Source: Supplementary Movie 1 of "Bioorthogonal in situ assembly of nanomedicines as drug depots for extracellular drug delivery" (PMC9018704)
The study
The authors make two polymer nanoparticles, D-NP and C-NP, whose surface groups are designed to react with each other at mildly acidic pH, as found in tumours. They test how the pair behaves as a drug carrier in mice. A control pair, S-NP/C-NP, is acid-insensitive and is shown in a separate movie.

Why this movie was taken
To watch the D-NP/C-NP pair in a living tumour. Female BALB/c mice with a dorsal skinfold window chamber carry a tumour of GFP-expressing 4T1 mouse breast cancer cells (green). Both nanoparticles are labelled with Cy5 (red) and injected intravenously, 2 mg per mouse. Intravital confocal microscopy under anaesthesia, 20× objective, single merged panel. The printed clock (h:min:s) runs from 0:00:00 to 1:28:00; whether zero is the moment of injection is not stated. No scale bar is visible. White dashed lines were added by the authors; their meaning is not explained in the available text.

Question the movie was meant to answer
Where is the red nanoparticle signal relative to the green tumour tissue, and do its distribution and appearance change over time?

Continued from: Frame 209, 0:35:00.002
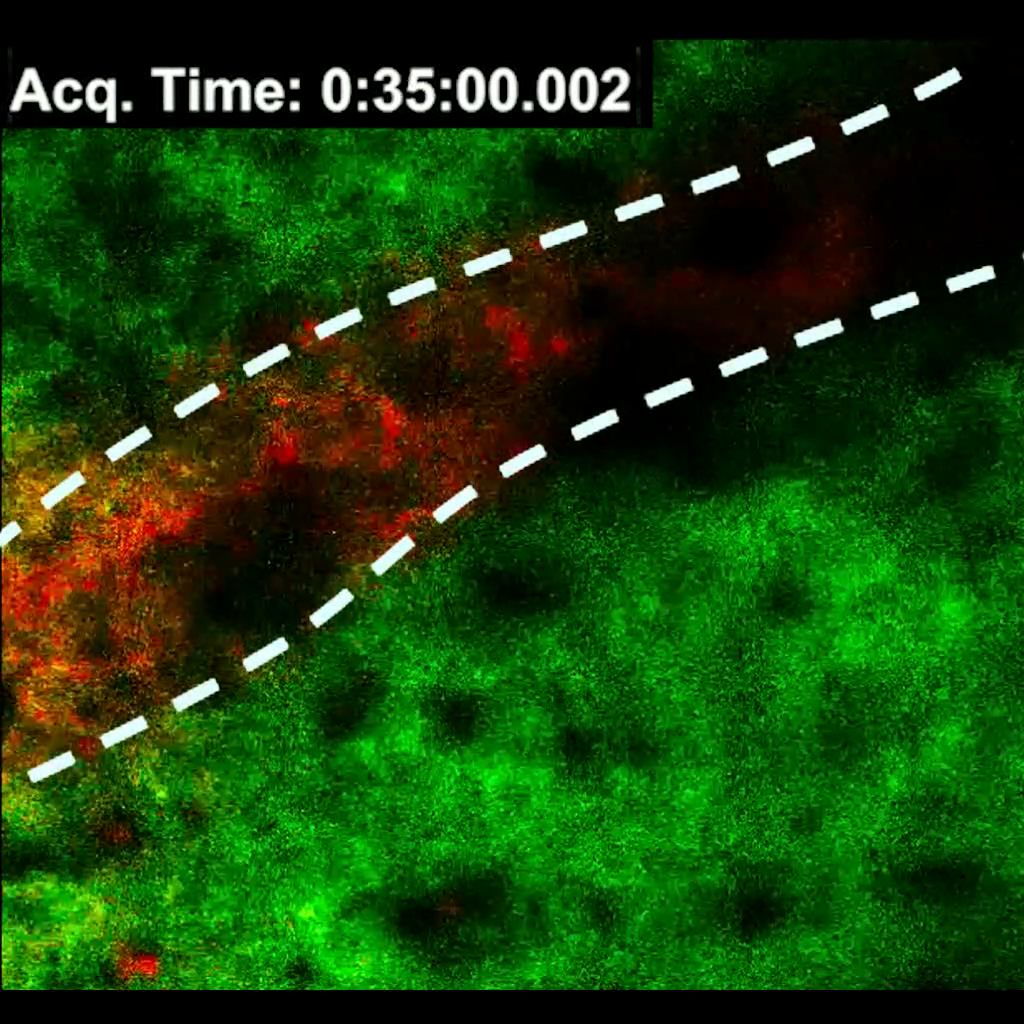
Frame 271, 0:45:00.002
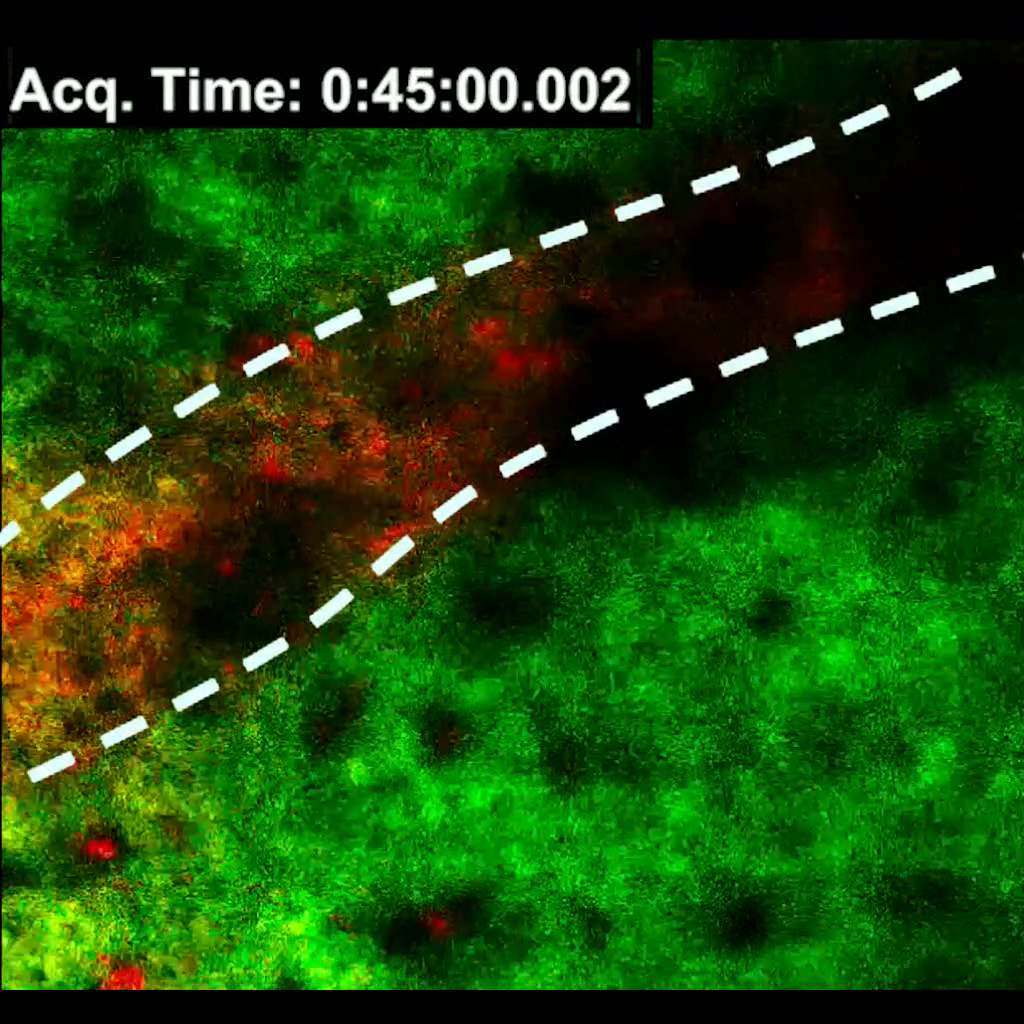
The nanoparticles spread into the tumour beside the bright end, and this is the fastest spread so far. Between 0:35 and 0:45 diffuse Cy5 among the GFP-expressing cells beyond the lower wall more than doubles, while GFP there rises by only about a sixth, so refocusing alone is a poor explanation. The edge of the detectable signal advances about one corridor width or a little less, mostly lengthwise, away from the bright end, while distant tumour stays empty. Because the tissue farther from the wall fills about as early as that close to it, particles may come from beneath or beyond the view as well as across this wall.

The discrete deposits also grow. The nearer pocket's Cy5 strengthens steadily from about 0:36 into a compact spot, the trace in the larger deep pocket becomes distinct, and fainter Cy5 appears in two pockets nearer the lower wall. In the deep pocket Cy5 fills only a small part of the dark space, which fits a host cell such as a macrophage, or a trapped clump, better than a plasma-filled capillary.

Within the corridor, a small spot appears in a formerly dark gap by about 0:40 and persists, and the main clusters hold their strength. D-NP/C-NP assembly remains unproven.

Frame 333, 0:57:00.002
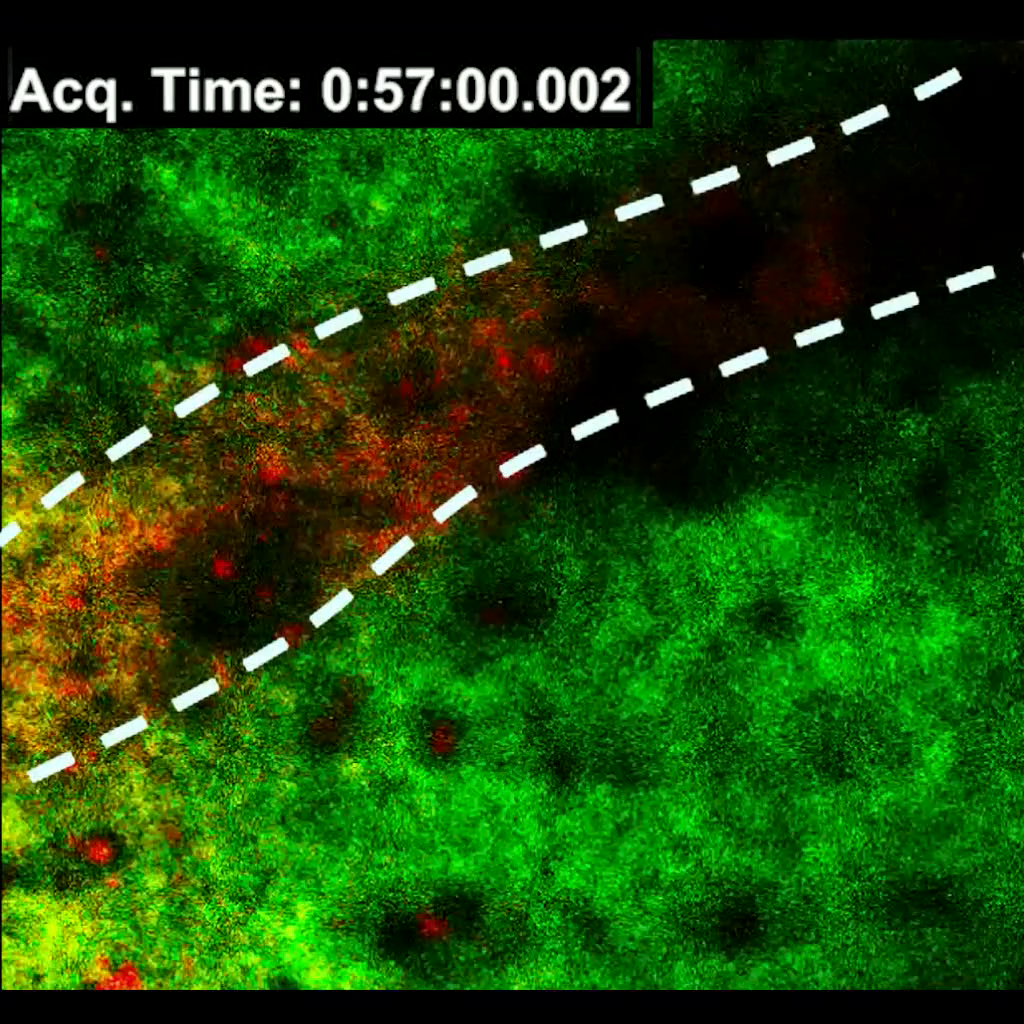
The carrier keeps building up in the tumour beside the bright end and in GFP-poor pockets on both sides of the presumed vessel. Diffuse Cy5 among GFP-expressing cells beyond the lower wall rises by about a third while GFP there changes little, and its edge creeps only slightly farther, so the spread has slowed. Tumour farther along the corridor still has no detectable carrier.

A trace appears in a dark pocket beyond the upper wall from about 0:51 and is a distinct, faint Cy5 spot by 0:57, while a pocket below the lower wall gains a fainter one and older deposits there become better defined. Inside the corridor, the spot in the formerly dark gap strengthens unevenly and a smaller one joins it. These sites stay put as they fill, which fits sessile phagocytes or trapped clumps better than crawling cells or flowing plasma.

The dim haze farther along the corridor has lost roughly a quarter of its Cy5 since 0:12, while the bright end and central cluster have not dimmed. That is what clearing plasma beside held particles would give, though bleaching or drift could contribute. The main cluster shows separate spots rather than merging, but D-NP/C-NP assemblies could be smaller than this microscope resolves.

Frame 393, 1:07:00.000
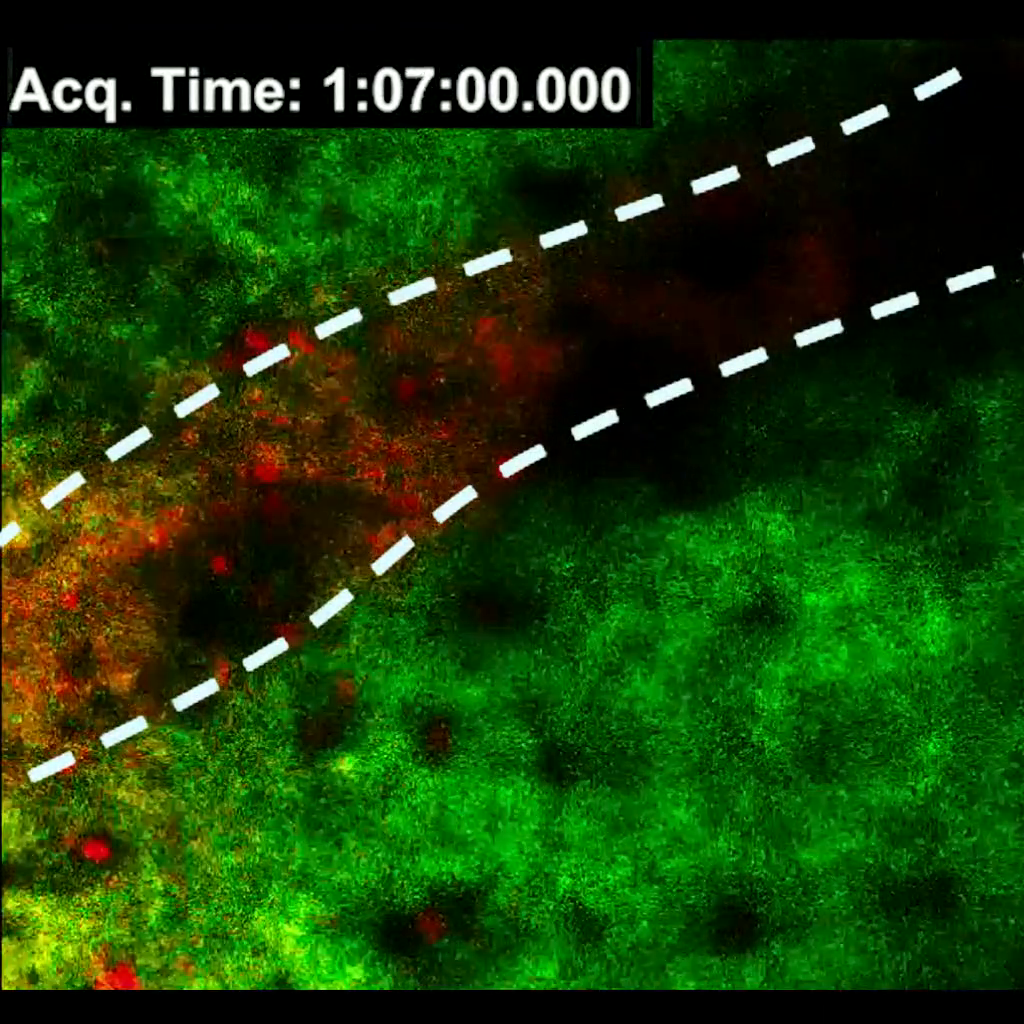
The carrier goes on spreading slowly through the tumour beside the bright end, while most discrete deposits change little. Diffuse Cy5 among GFP-expressing cells beyond the lower wall rises by a further fifth or so by 1:05 although GFP there does not, and its detectable edge reaches farther along the corridor. At 1:07 both signals fall together, so that last drop is probably a focus or brightness change and not loss of carrier.

The deposits in GFP-poor pockets below the lower wall keep their positions, and the most compact one, beside the bright end, stays bright and rounded, as expected for particles stored in sessile phagocytes or trapped in matrix. A deposit just outside the upper wall strengthens. The fainter spot in the pocket farther beyond that wall fades by 1:02, returns at 1:04 and is nearly lost again at 1:07. Particles are unlikely to leave and return so quickly, so small focus shifts probably move it in and out of view.

Inside the corridor the main clusters persist, so carrier is retained there. The bright end loses GFP more than Cy5 at 1:07, so its redder look does not show delivery or D-NP/C-NP assembly.

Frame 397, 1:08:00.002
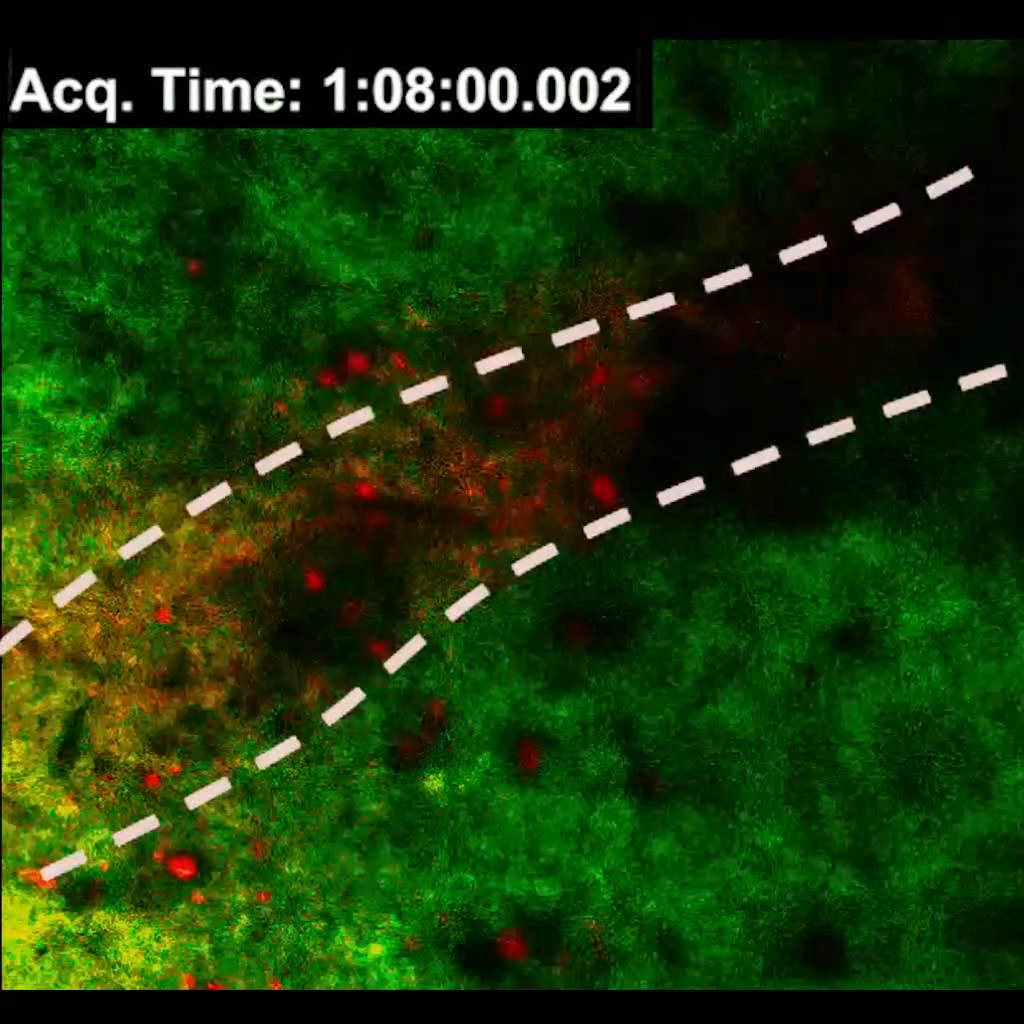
The tumour, presumed vessel and nanoparticle deposits have moved together, and the carrier remains held in that tissue. The deposit beside the bright end, those in GFP-poor pockets below the lower wall and the main corridor spots all shift along by nearly the same distance and keep their spacing, as expected if cells, matrix or stagnant blood hold them. The redrawn lines do not follow this shift exactly, so the upper-wall spots now lying farther outside their line are not evidence of extravasation.

Many Cy5 spots are sharper, small ones appear around the lower wall at the bright end, and the deposit beyond the upper wall returns. The corridor's diffuse Cy5 and much of the tumour's GFP dim at the same time, but the GFP texture matches the previous scan as closely as neighbouring scans match each other, and the drawn lines change tint too. The dimming therefore mostly reflects new imaging or display settings, perhaps with slight refocusing, and not sudden plasma clearance, tumour-cell loss or D-NP/C-NP assembly. Brightness and spot counts cannot be compared directly across this moment.

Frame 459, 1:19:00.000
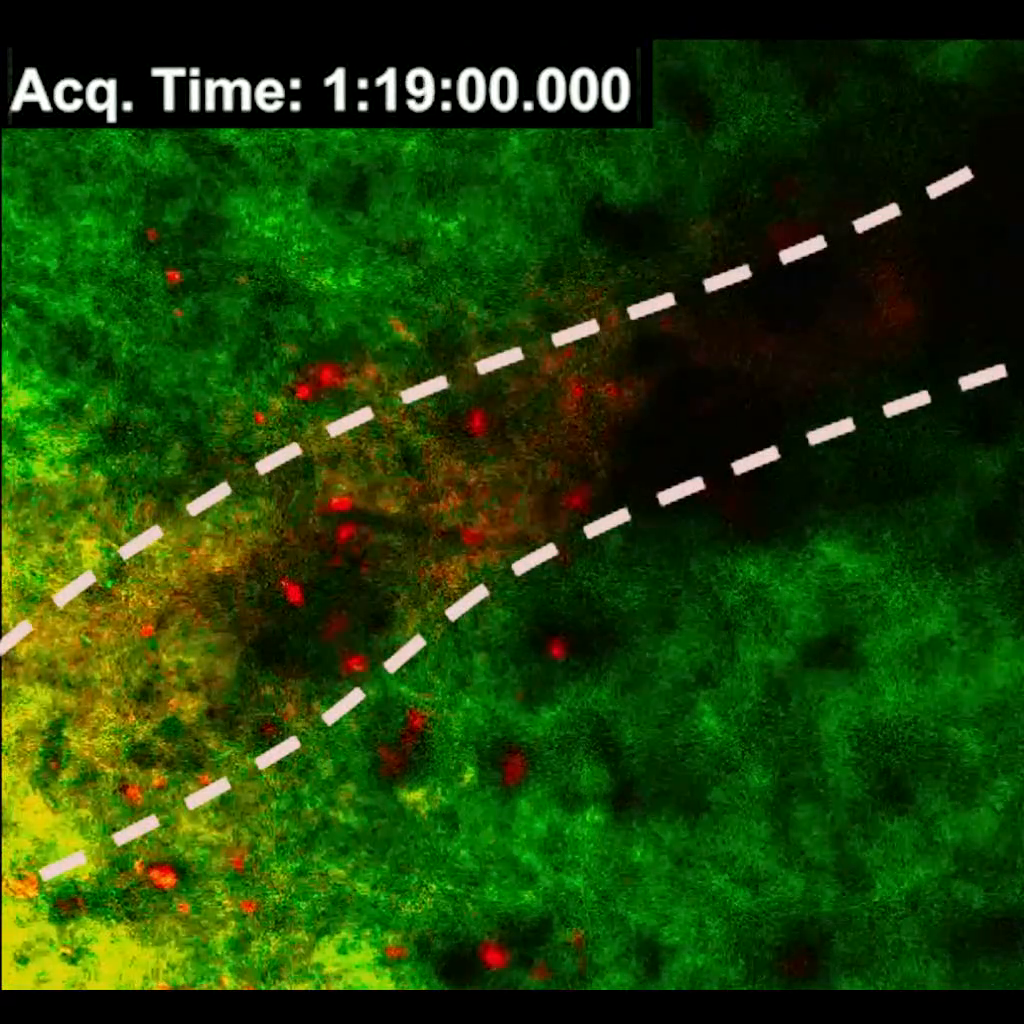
The carrier is still building up outside the presumed vessel. As the tissue drifts slowly as one piece, diffuse Cy5 among the GFP-expressing cells beside the bright end rises faster than GFP does, by roughly a third or more against about a tenth. Tumour farther along the corridor still shows none.

The deposits strengthen as well. One in a GFP-poor pocket below the lower wall grows from a faint smear to a compact Cy5 spot, the neighbouring pair becomes clearer, tiny spots join the deposit beyond the upper wall from about 1:15, and a trace appears in a deeper, previously dark pocket by 1:17. This gradual filling at fixed sites fits uptake by resident phagocytes, or trapping of leaked particles, but drift in depth could also bring old deposits into focus.

Inside the corridor, several spots sharpen while one near the lower wall weakens, and the faint haze beyond persists. Such uneven change favours refocusing over uniform washout. Growing Cy5–GFP overlap shows more carrier in the same tissue as tumour cells, but neither uptake by those cells nor D-NP/C-NP assembly.

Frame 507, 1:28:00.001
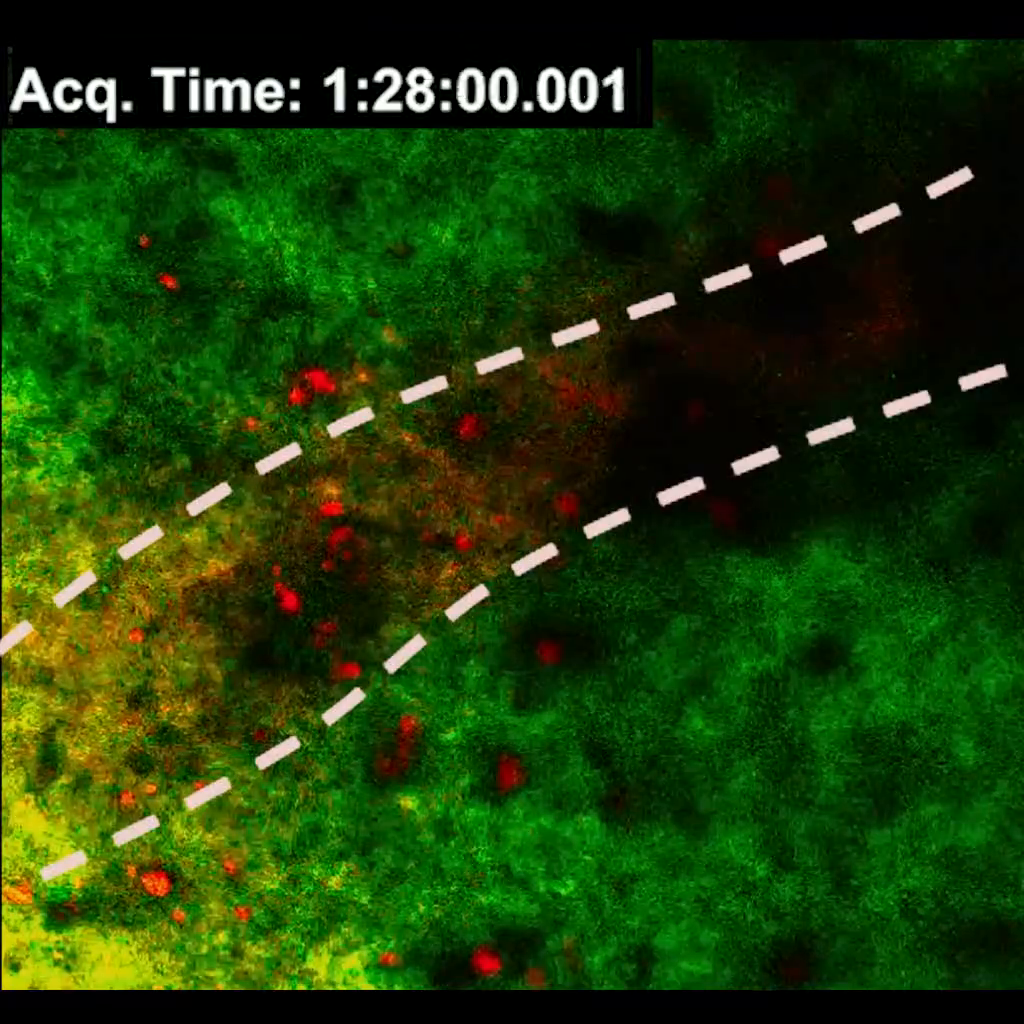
The nanoparticles are mostly holding their positions at the end of the recording, with no convincing new delivery in these nine minutes. Diffuse Cy5 beside the bright end fluctuates with GFP and ends about where it was. The deposits beside both walls, in the GFP-poor pockets and inside the corridor drift slightly together and keep their spacing. One compact pocket deposit below the lower wall dims by 1:22 and stays weaker, while others keep their strength, which fits drift in depth.

At 1:28, Cy5 near the upper wall and in the central cluster forms small arcs around darker centres. Particle-filled vesicles around a nucleus in a phagocyte or lining cell could look like this, but one scan is weak evidence.

Over the whole movie, Cy5 goes from being nearly confined to the corridor to also filling a broad zone of GFP-expressing tumour beside its bright end and marking scattered pockets on both sides. This is consistent with leakage, slow spread and local retention. Tumour farther along the corridor still lacks clear Cy5. Whether D-NP/C-NP assembly causes the retention requires the S-NP/C-NP control and a reporter of particle contact.

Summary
Nanoparticles injected into the blood must cross the tumour's leaky vessel walls. Acidic interstitium is then meant to make D-NP and C-NP react, which could slow their escape. At 0:00 the Cy5 carrier is patchy and almost confined to a GFP-poor corridor, probably a vessel. Through 0:12 its bright patches keep their places across fresh scans, so they are held rather than freely flowing.

From about 0:14 to 0:23 Cy5 appears in two GFP-poor pockets and faintly in GFP-expressing tissue below the corridor's bright end. Diffuse Cy5 there then rises about tenfold by 1:05 while local GFP rises by roughly a quarter and distant tumour stays empty. Its edge moves lengthwise, away from the bright end, fastest around 0:35 to 0:45. Compact deposits also fill at fixed sites on both sides. The picture is reset at 0:12 and 1:08, with tissue displacement and changed brightness, so levels compare only within each clip; Cy5 rises again from 1:08 to 1:19, then stays level to 1:28. Leakage, slow spread and then trapping or uptake fit best, though slow depth drift may contribute.

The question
This movie largely answers the question. Cy5 begins between the dashed lines, beside the GFP-expressing tumour (0:00–0:12). It later also occupies a broad zone of GFP-expressing tissue beside the bright end (0:35 onward), scattered GFP-poor pockets (0:45) and sites beyond both walls (1:28), while tumour farther along the corridor lacks clear Cy5. Its appearance gains two components: a spreading haze overlapping GFP, and compact spots. Within the corridor the clusters stay while the dimmer haze farther along fades by about a quarter from 0:12 to 0:57.

Overlap does not prove tumour-cell uptake, and Cy5 on both particles cannot show that they reacted. In the S-NP/C-NP control movie, Cy5 stays mostly in its vessel and one GFP-poor patch gradually fills, without a comparable broad spread. That is one field with a different vessel and settings, so it supports a difference between the pairs only weakly.

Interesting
1. Most of the Cy5 gained beyond the lower wall is diffuse and lies in GFP-expressing tissue, not in the GFP-poor pockets. It spreads lengthwise and does not start at the lower wall, so the source may be a leaky stretch at or beyond the bright end, or a vessel below the plane. Confidence in the spread is moderate to high, in the source low. Z-stacks with a CD31 label and differently sized dextrans would locate it.

2. The compact deposits sit in GFP-poor spots that were already GFP-poor before they filled. Host macrophages are plausible holders: in another tumour model, particles moved within one to three hours into perivascular host cells, and less into tumour cells (PMC4711745). I am moderately confident that non-tumour compartments are involved, less so about macrophages. F4/80 or CD68 staining and macrophage depletion would test this.

3. D-NP/C-NP may be trapped outside cells. In the paper's culture movie, this pair forms large clumps outside 4T1 cells, while S-NP/C-NP ends up with more Cy5 inside them. Fixed compact deposits in the tumour could be such clumps, but they could equally be cells; arcs around darker centres at 1:28 hint at cells with low confidence. D-NP/C-NP FRET with membrane and lysosomal labels would separate these.

